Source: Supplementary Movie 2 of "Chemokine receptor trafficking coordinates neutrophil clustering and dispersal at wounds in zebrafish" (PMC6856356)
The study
The authors wound the fin of living, anaesthetised zebrafish larvae, film neutrophils, and test what two chemokine receptors, Cxcr1 and Cxcr2, do in their migration and where each receptor sits in the cell.

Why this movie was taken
It is part of the basic description of the two receptors in wounded larvae. Transgenic larvae, 3 days post fertilization, express Cxcr1 (left panel, lyz:Cxcr1-FT) or Cxcr2 (right panel, lyz:Cxcr2-FT) in neutrophils, fused to a fluorescent timer. Green is sfGFP, which matures in under 10 min and is quenched in acidic surroundings; magenta is tagRFP, which needs over 1.5 h to fluoresce and is acid-stable, so it marks older receptor. Labels: CHT, caudal hematopoietic tissue, where neutrophils are produced; VF, ventral fin; WOUND, the wound site. Confocal stacks were taken every 30 s for 60 min, starting within 10 min of wounding. No clock is printed. Scale bar 25 µm.

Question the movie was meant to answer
How do neutrophils carrying each tagged receptor behave after a fin wound, and does the receptor's distribution in the cells change over time?

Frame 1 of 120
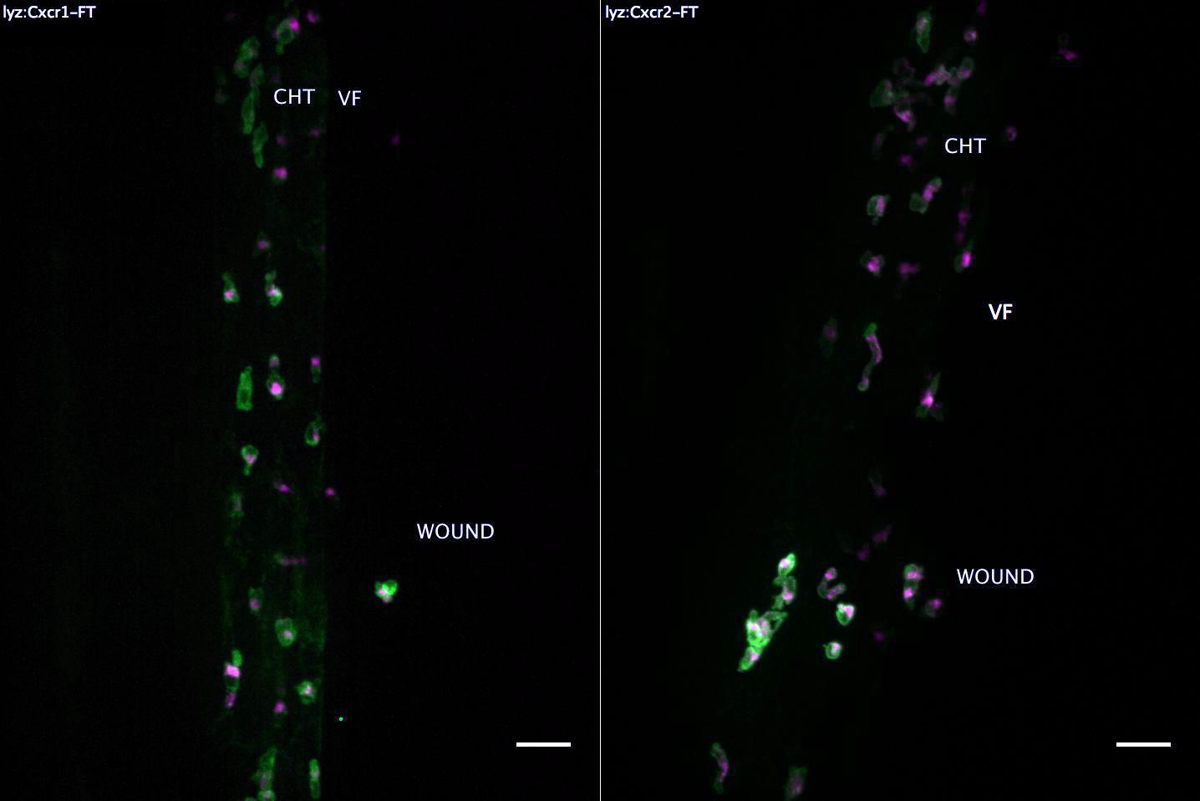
Neutrophils made in the caudal hematopoietic tissue are the larva's fast responders. When the ventral fin is cut, damaged tissue releases attractants, including Cxcl8-family chemokines, and neutrophils that sense them through G-protein-coupled receptors such as Cxcr1 and Cxcr2 crawl out of the tissue into the fin. In other systems, ligand binding drives these receptors into endosomes, from which they are recycled or degraded, and this tunes how long a cell keeps responding. The timer can follow that traffic: sfGFP reports receptor at the surface or in other non-acidic places, while tagRFP without sfGFP points to old receptor in acidic compartments, probably lysosomes.

Within about 10 min of wounding, most Cxcr1-FT neutrophils are still strung along the hematopoietic tissue, with one compact, bright cell already in the fin by the wound. Many show an sfGFP rim around a tagRFP-rich spot, so surface receptor coexists with an older internal pool, probably from baseline turnover. Cxcr2-FT neutrophils also carry rims and internal tagRFP, but several already sit near the wound, beside a tight, bright group at the tissue's edge. One frame cannot show whether they migrated there or were already nearby, and expression varies between cells, so brightness alone does not measure receptor response.

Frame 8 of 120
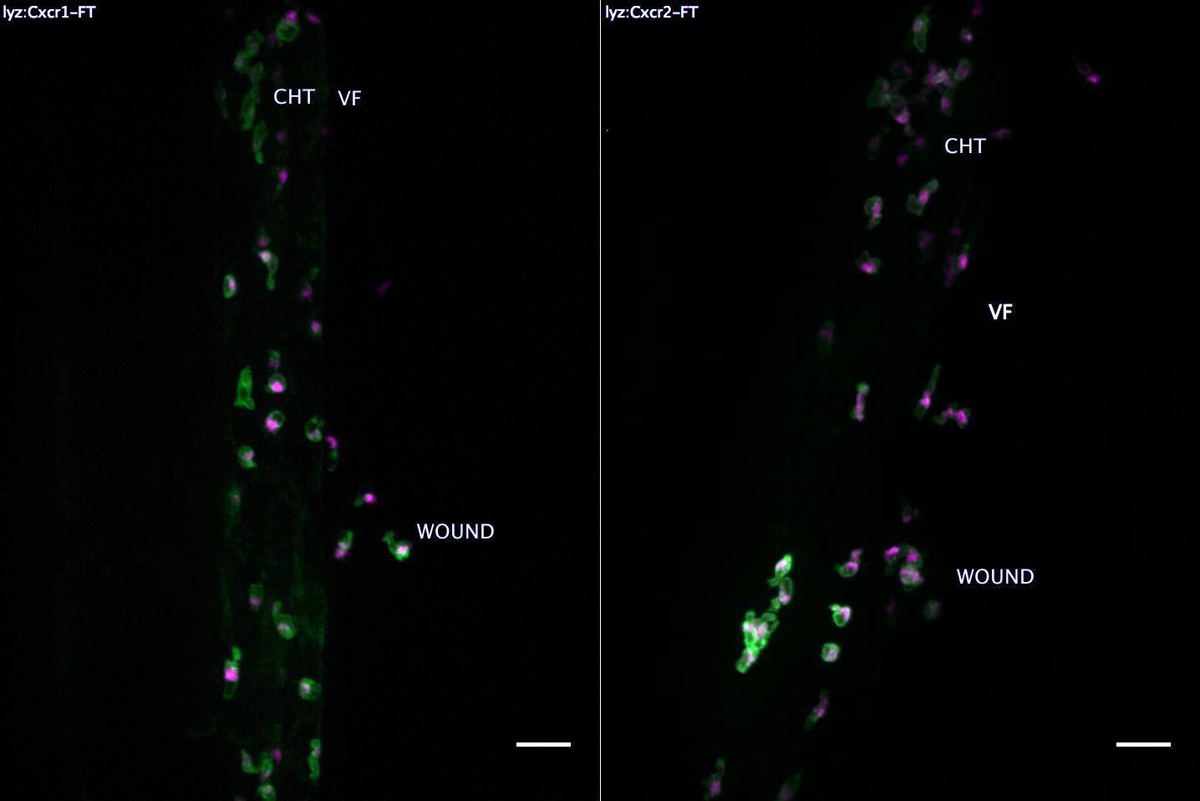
Neutrophils are now being recruited: over about 3.5 min, cells leave the hematopoietic tissue and converge on the wound, as expected if they read a wound-derived gradient, though the gradient itself is unseen. Two Cxcr1-FT cells cross the tissue's edge into the fin and a third emerges behind them. The bright fin cell rounds, stretches and turns, advancing roughly 20 µm, an ordinary amoeboid pace that implies actin-driven protrusion and rear contraction. Cxcr2-FT neutrophils tighten into a small cluster at the wound, and another crawls in along the tissue. The very bright group at the tissue's edge hardly shifts, so strong reporter expression does not predict mobilisation.

Receptor distribution shows no consistent shift yet. The moving Cxcr1-FT fin cell keeps strong sfGFP, and wound-clustered Cxcr2-FT cells keep rims. TagRFP matures too slowly to report newly made receptor here, so its moving spots are probably pre-existing vesicles carried as cells change shape.

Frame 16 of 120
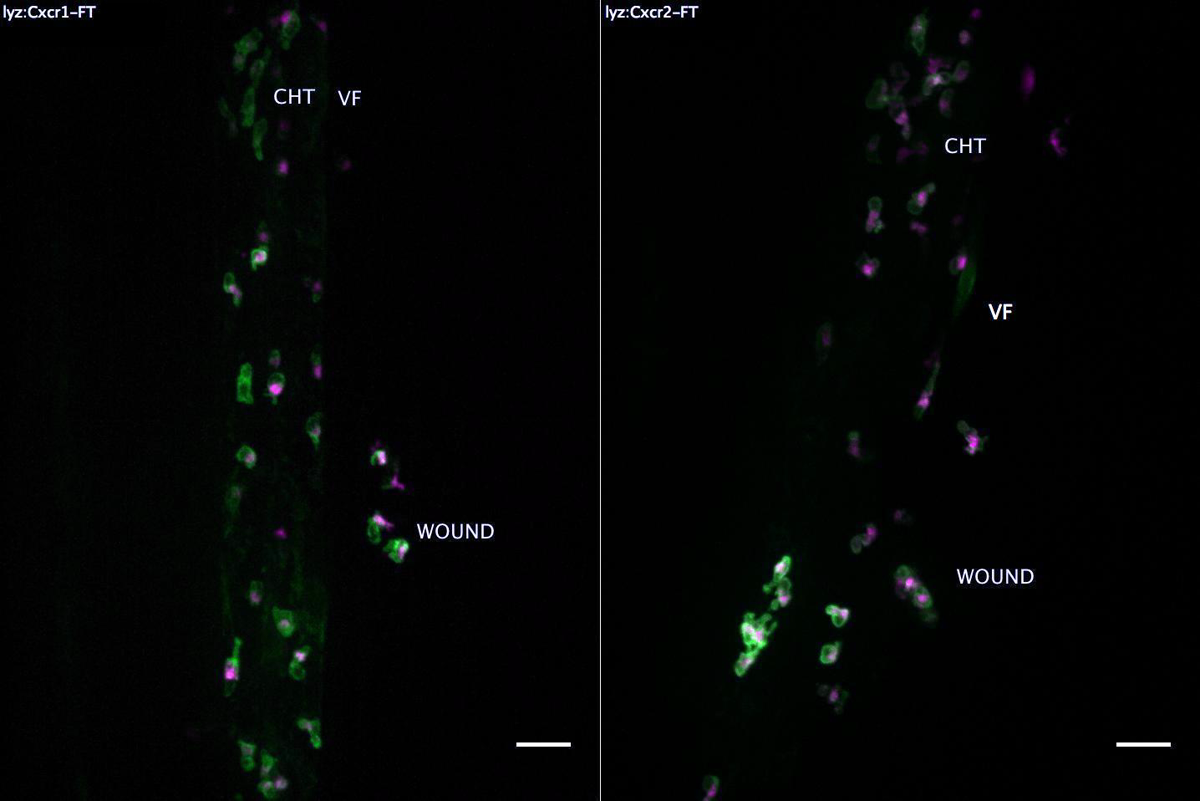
The wound keeps recruiting neutrophils and now begins to hold those that arrive. The third Cxcr1-FT cell clears the tissue's edge and crawls over 20 µm through the fin in 4 min, while another closes on the bright cell. That first arrival now changes shape almost in place, so it is still motile but no longer advancing, probably because local cues have become strong or less directional. Contact with neighbours could also slow it.

A Cxcr1-FT cell inside the hematopoietic tissue elongates and abruptly disappears. It may have entered the circulation or left the imaged depth; its briefly separated sfGFP and tagRFP probably reflect fast movement between channel exposures, not receptor sorting.

Cxcr2-FT neutrophils pack into an elongated pair at the wound as others approach; the bright group stays put. Clustered cells of both lines still carry sfGFP, but it is already clumpier in Cxcr1-FT cells in the fin than in the even rims of those left in the hematopoietic tissue. That fits Cxcr1 starting to move from the surface into vesicles that are not yet acidic, although few cells can be compared and crawling also distorts rims.

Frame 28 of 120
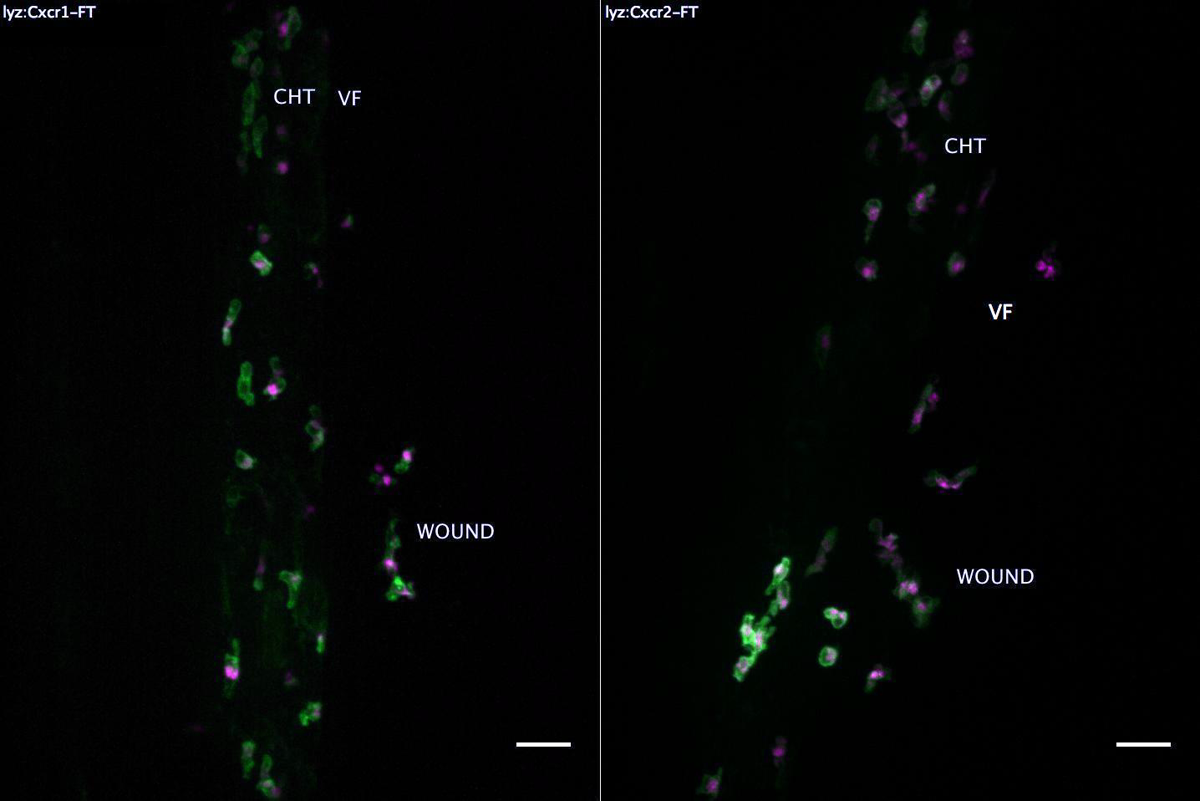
Recruitment now draws on more distant neutrophils, while cells already at the wound patrol it instead of settling. A Cxcr2-FT neutrophil crawls through the fin toward the wound, covering roughly 55 µm in 6 min. Others converge from different directions, and one joins the cluster, which loosens into a chain. This fits a spreading attractant signal, perhaps reinforced by arriving neutrophils, though neither is visible here.

The first Cxcr1-FT arrival resumes crawling, about 18 µm along the fin with a neighbour behind it, so its earlier stall was only a pause. Inside the hematopoietic tissue, another Cxcr1-FT cell reaches the edge but stretches along it without crossing; the boundary may slow exit.

The bright Cxcr1-FT arrival keeps strong sfGFP, but in Cxcr1-FT fin cells that signal stays broken into clumps, while cells in the tissue keep even rims. Cxcr2-FT cells in the wound chain are fainter, yet their sfGFP is less clumped. Cxcr1 is therefore the better candidate for ligand-driven internalisation; faintness alone says little, because expression differs between cells and stretching thins rims.

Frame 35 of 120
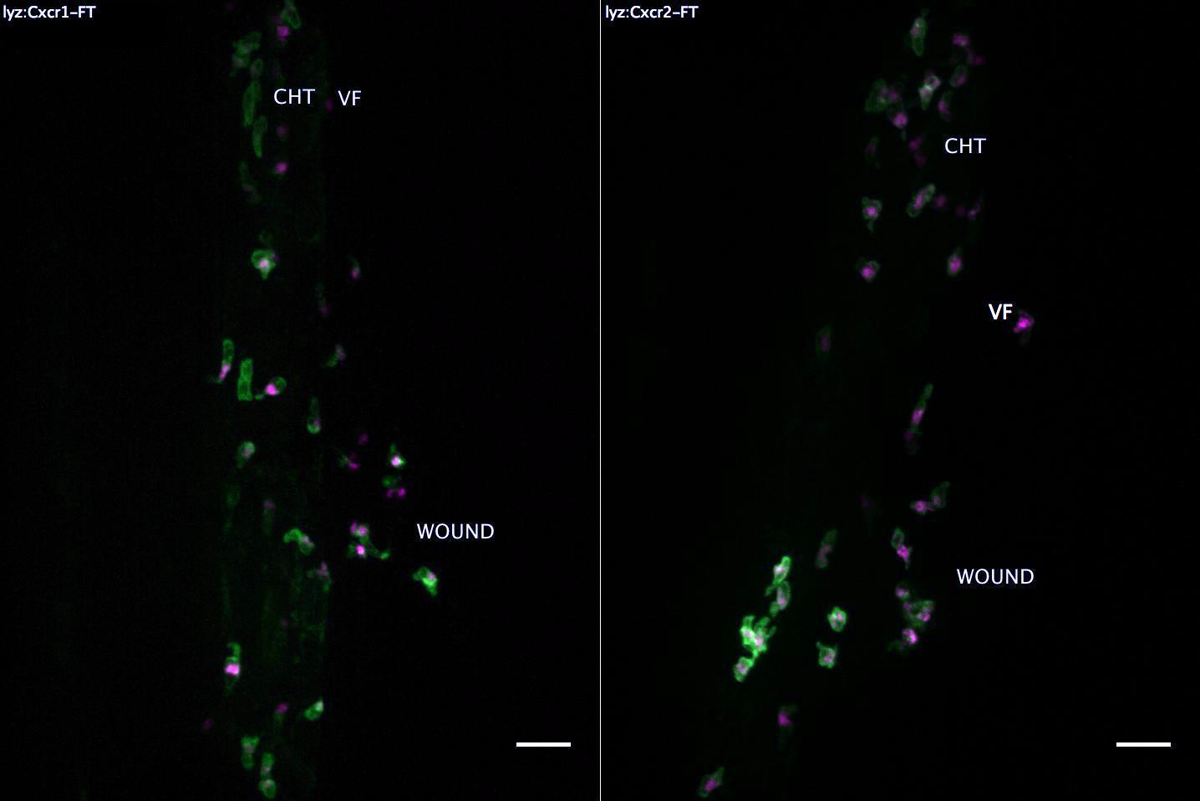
Recruitment continues while neutrophils already at the wound go separate ways, so they are probably not following one shared gradient. The first Cxcr1-FT arrival crawls about 12 µm farther from the hematopoietic tissue, while its neighbour backs about 14 µm toward that tissue and meets a newcomer that has come from the tissue's edge at roughly 7 µm/min. Crowding, contact or local changes in attractant could each turn a cell around. The Cxcr1-FT cell noted earlier at the boundary still has not crossed.

The travelling Cxcr2-FT cell keeps heading for the wound, covering about 27 µm, and another joins the cluster from the opposite side. The very bright group again stays put.

The first Cxcr1-FT arrival keeps strong sfGFP, in clumps as in other Cxcr1-FT fin cells. The Cxcr1-FT newcomer is already tagRFP-dominated as it leaves, so tagRFP dominance is not peculiar to Cxcr2 or to wound exposure and does not by itself report internalisation; the breaking of the sfGFP outline is the more useful sign.

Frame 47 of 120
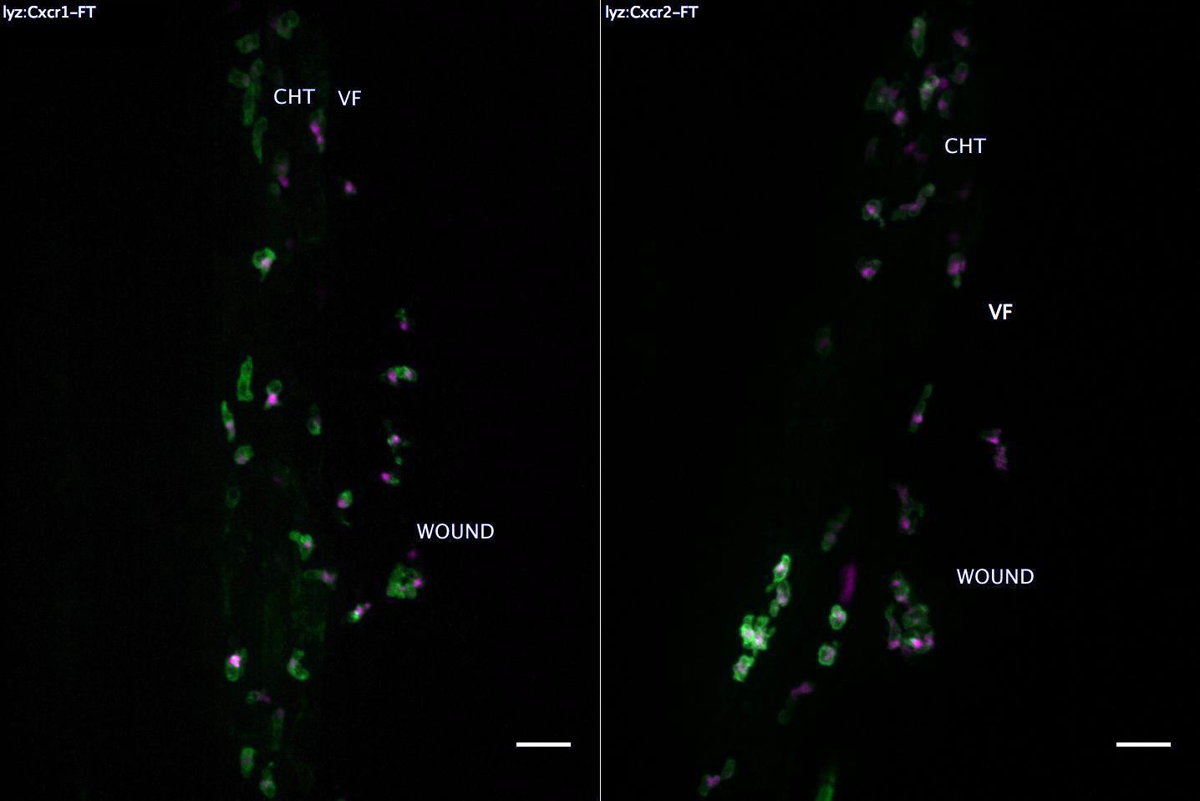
The wound response is shifting from scattered searching toward clustering. The leading Cxcr1-FT cell stops advancing and drifts about 10 µm back toward the tissue while spreading into lobes, and a tagRFP-rich neighbour crawls over and joins it. That cell's former partner backs away, so attraction to the cluster is not uniform. Two Cxcr1-FT cells farther along the fin each move about 30 µm outward, and another probably travels away from the wound to meet one of them. More cells emerge from the hematopoietic tissue.

Cxcr2-FT neutrophils stream along the fin into a larger, tighter wound cluster, and the traveller covers nearly 60 µm toward it. In other zebrafish wounds, clustering neutrophils recruit one another with LTB4 (PMC7372224); such relay is possible but unseen here.

Clustered Cxcr1-FT sfGFP is strong but lumpy rather than confined to outlines, and Cxcr1-FT fin cells remain clumpier than those in the tissue, consistent with receptor gathered in non-acidic vesicles. Cxcr2-FT rims are fainter but traceable around tagRFP spots. A brief tagRFP-only streak is probably a circulating cell caught between channel exposures.

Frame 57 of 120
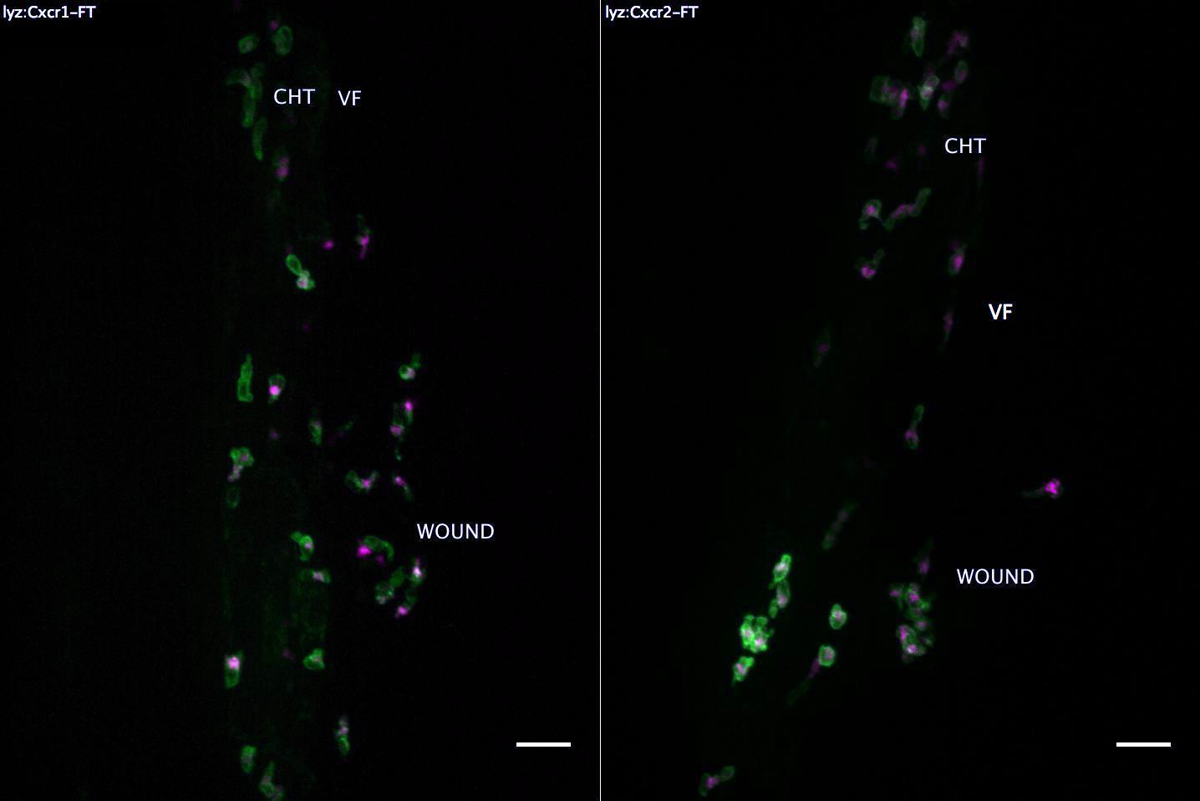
Neutrophil clustering at the wound proves reversible in one line and more stable in the other. Three tagRFP-rich Cxcr1-FT cells, probably including the one that had backed away, gather into the cluster within about 2 min. It stays compact for a few minutes, then breaks within about a minute into a loose group roughly 35 µm across. Two rounded sfGFP bodies stay almost still in its middle: one, probably the first arrival, holds bright puncta, and the other is smooth with almost no tagRFP. In other zebrafish wounds a pioneer neutrophil rounds up, stops and becomes the centre of a swarm (PMC8298094), so these may have drawn the others in; the movers' attraction to them is short-lived.

Supply continues: a Cxcr1-FT cell travels about 50 µm along the tissue's edge toward the wound, and others follow from both sides.

The Cxcr2-FT cluster stays cohesive and gains a cell from along the fin. The long-distance traveller, however, stalls and then turns about 25 µm outward, so it was not simply heading for that cluster.

As the Cxcr1-FT cells separate, many show sfGFP in puncta and broken rims, so overlap does not explain the clumping; Cxcr2-FT cells keep more even outlines.

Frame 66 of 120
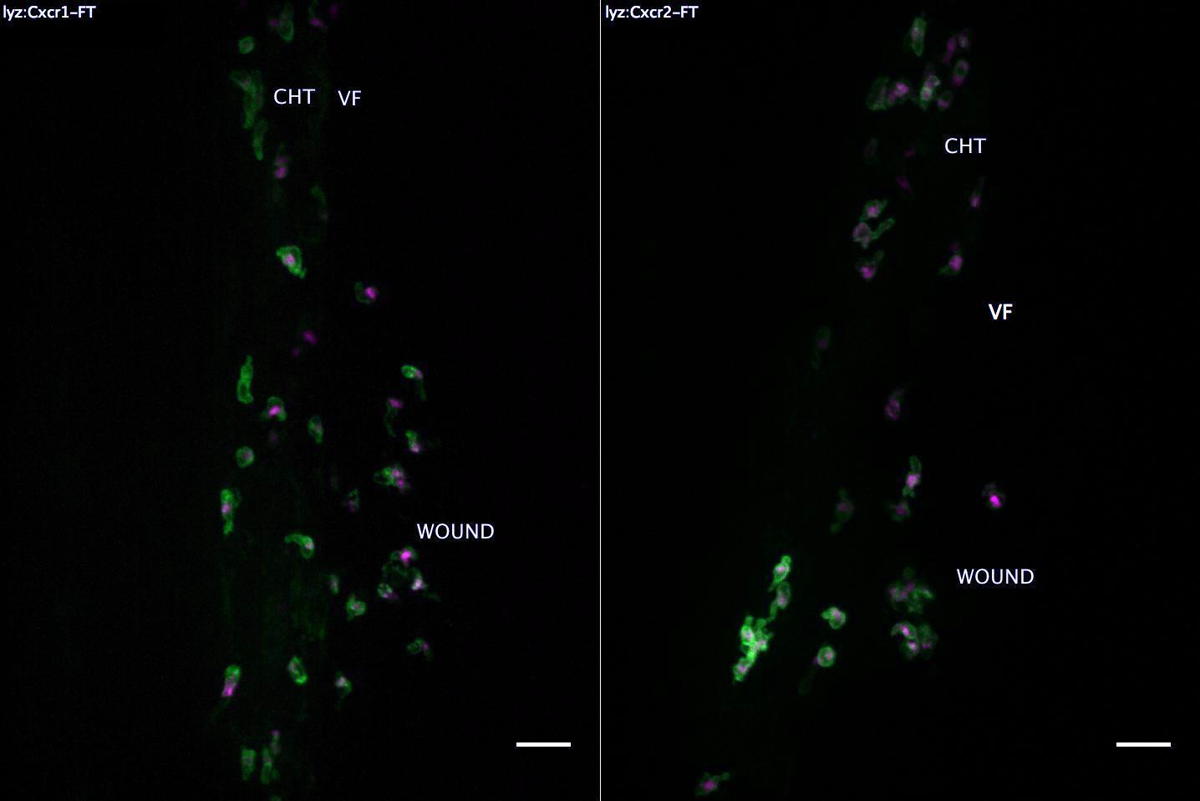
Neutrophil clusters at the wound are dynamic, with cells arriving and leaving at once, as expected if local attraction competes with each cell's own motility. One Cxcr1-FT neutrophil crawls about 18 µm out of the loosened group in roughly 2 min, then stalls. A tagRFP-rich cell moves in, another cell exits the hematopoietic tissue to join its edge, and two or three cells gather into a second cluster farther along the fin. In the loosened group, the smooth rounded body loses about half its sfGFP over 4-5 min without moving, perhaps a dying cell or shed fragment leaking or leaving the imaged depth, while the rounded cell with bright puncta stays in place.

The Cxcr2-FT cluster now parts into two adjacent groups, so the earlier contrast in stability between the lines looks weaker. Its supply continues: one fin cell covers about 45 µm toward the wound in 4.5 min, following another. The long-distance traveller reverses again, returning about 25 µm inward before slowing, so it probably still senses guidance cues, although wandering could look similar.

After half an hour of filming, Cxcr1-FT wound cells hold sfGFP in puncta and broken outlines unlike the even rims in the tissue, so Cxcr1 has probably been internalised; Cxcr2-FT wound cells keep rims around tagRFP.

